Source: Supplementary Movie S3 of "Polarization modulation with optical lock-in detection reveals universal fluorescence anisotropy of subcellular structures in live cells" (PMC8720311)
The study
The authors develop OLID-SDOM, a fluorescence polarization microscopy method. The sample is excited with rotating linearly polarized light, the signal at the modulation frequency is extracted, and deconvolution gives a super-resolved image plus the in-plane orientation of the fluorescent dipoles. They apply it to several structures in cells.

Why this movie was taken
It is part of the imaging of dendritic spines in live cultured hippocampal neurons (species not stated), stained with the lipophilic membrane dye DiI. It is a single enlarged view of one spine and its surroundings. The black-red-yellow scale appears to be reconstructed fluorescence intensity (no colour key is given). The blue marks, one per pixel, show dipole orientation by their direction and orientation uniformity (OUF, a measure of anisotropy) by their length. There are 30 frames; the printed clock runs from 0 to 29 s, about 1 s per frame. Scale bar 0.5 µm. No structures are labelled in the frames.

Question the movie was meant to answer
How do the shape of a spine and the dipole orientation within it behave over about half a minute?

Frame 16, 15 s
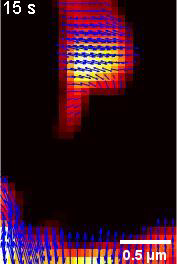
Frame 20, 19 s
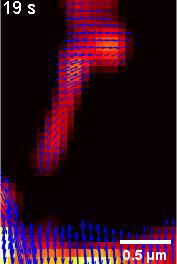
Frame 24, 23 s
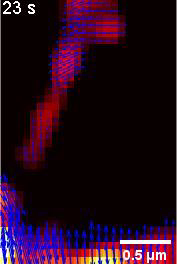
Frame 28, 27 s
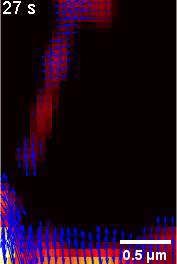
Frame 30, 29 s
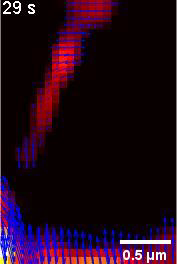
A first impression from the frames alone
The late process behaves like a retraction fibre or tether whose brightness may report tension. Seen: from about 23 s the tip keeps its distance from the shaft while the head recedes, so the process lengthens mainly at its root and dims. When the head stops at 28-29 s, the upper process brightens without widening. Established: a membrane tube narrower than the resolution carries dye signal that scales with its radius, and higher tension makes such tubes thinner. Inference: the early growth may be protrusive, but the late process may be pulled out by the withdrawing head, with dimming as thinning and brightening as relaxation. A filopodium may thus change mechanically into a passive tether within seconds.

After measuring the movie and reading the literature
Thin spine process: tension readout remains untested
A thin process on one neuron keeps its tip still while the swelling above it draws back, and it fades slightly and then brightens, but one event without a force or actin measurement cannot show that it is a stretched membrane thread.

No force, actin or depth measurement exists here, and this is one process in one field. Whether it is a membrane tether, and whether its brightness reports tension, cannot be decided.

After a first process withdraws, a thin second one leaves the lower margin of a swelling on a DiI-stained hippocampal neuron. I located the view in the whole-field movies and measured it in widefield, before deconvolution; these are the same exposures, not a repeat.

Much of the description holds. From frame 23 the tip stays within about two pixels while the swelling's lower edge recedes from row 105.4 to 102.9, then moves back slightly at frame 30. The upper process brightens by 32% over frames 28-30 without widening; none of 11 control processes does so, and only 0.8% of thin-process pixels in the field rise as much.

The description overstates other parts. Most lengthening, 0.51 to 1.21 um, is earlier and includes advance of the tip; the later root-side gain is 0.1-0.2 um. The dimming is 18-27% over four seconds after bleaching correction, against about 65% in the reconstructed movie.

A first measurement suggested that length and brightness were unrelated. It used a poor edge. With the swelling's shoulder as the edge, lengthening steps go with dimming steps (rho -0.50 to -0.78, 8 steps), as a tether would predict. This weakens without the last frame (-0.25 to -0.67) and disappears at two-second steps (-0.11 to +0.11). The process also brightens 18% in frames 26-29 while still lengthening. The evidence is suggestive at most.

Other causes remain open. The brightening is strongest at the root, and over the last two seconds the lower part gains about what the upper swelling loses, which suits transfer of dye; but the swelling flickers by a similar amount, and during the dimming 23% of the path's signal is lost with no gain above. Tilt out of the focal plane could explain that loss, although the process does not broaden.

The paper reports the second bud extending, not its later behaviour; Fig. 6c ends at 8 s, and the image of Fig. S8 could not be opened. Reading tension from tether fluorescence is established with measured force (PMC11580022); pulled neuronal tubes can contain cycling actin (PMC13578904); brief spine protrusions are common (PMC9895827). What is left is one time course. Cutting the tip, an actin marker and depth sampling in many processes would decide it.

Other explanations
1. Tether with tension-dependent radius, about 20%. For: still tip; receding head; straight axis (residual 0.05-0.15 px); diffraction-limited width, narrowing 2.45 -> 2.2 px; head stops and moves back as brightness rises; length and brightness steps anticorrelate (rho to -0.78). Against: that relation vanishes at 2-s steps and weakens without frame 30; brightness rises 18% in frames 26-29 while the process still lengthens; an 8-11% shortening in the last step goes with a 23% rise; the rise is uneven, where one tension in a short tube would be expected to act along its length (inference). Straightness was the same while the tip advanced; 2 of 5 control processes also narrowed (L8, L12). Steady brightness during early growth does not refute it, because the first reader calls that phase protrusive.

2. Axial motion or tilt, about 25%. For: single plane; sideways swing of about 2 px at frames 22-24; path total falls 23%; gradient along the process. Against: no broadening when dim; no field focus jump.

3. Bleaching, display and reconstruction as the main cause, about 10%. They exaggerate the dimming. Odd/even flicker of up to 0.2-0.3 ln units occurs in 2 of 11 dim controls (L5, L6), so a single-frame step is weak. Against: the frame 28-30 rise is near the 99th percentile of the field.

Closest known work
Nearest opened: PMC11580022 (passages). In bipolar neurons tether fluorescence is used as an inverse reader of tension; tethers are pulled by beads, force is measured and they are shown cytoskeleton-free. Same principle; here there is no force, actin or severing test, and the process arose spontaneously.

PMC13578904 (passages): tubes pulled from axons are invaded by actin and show growth-retraction and load-fail cycles, with actin signal graded from base to tip in growth; differs in stain (actin), length about 10 um, imposed pull. It shows that a pulled tube need not stay passive.

PMC9895827 (passages): most spinules are short (<0.5 um), live under 60 s, and extend and retract repeatedly; same kind of protrusion, no tension readout.

PMC3788765 (passages): cultured hippocampal dendritic filopodia protrude, contact and retract.

Not opened, openings only: PMC6689027 (pulling filopodia tips gives sustained growth), PMC11706780 (membrane mechanics and axonal swellings).

Left as new: only the time course of one spontaneous process, dimming then brightening from the root, with no established cause.

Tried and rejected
- My first conclusion, that length was constant after frame 22 and unrelated to brightness, depended on a width-based head edge. The intensity edge of a check and four shoulder edges show recession, so it is withdrawn.
- Drift and focus: smooth, at most 0.4 px.
- Two bleaching normalisations keep the order of events.
- Main-movie head edge failed near the crop border.
- First tip fit gave gaps at frames 20-22; replaced in a check. A fixed-threshold tip can lengthen as brightness rises, which works against an anticorrelation.
- Correlations use several edges and windows without correction for multiple tests.
- Box controls are hand-placed; L10 grows (+60% over frames 22-28).

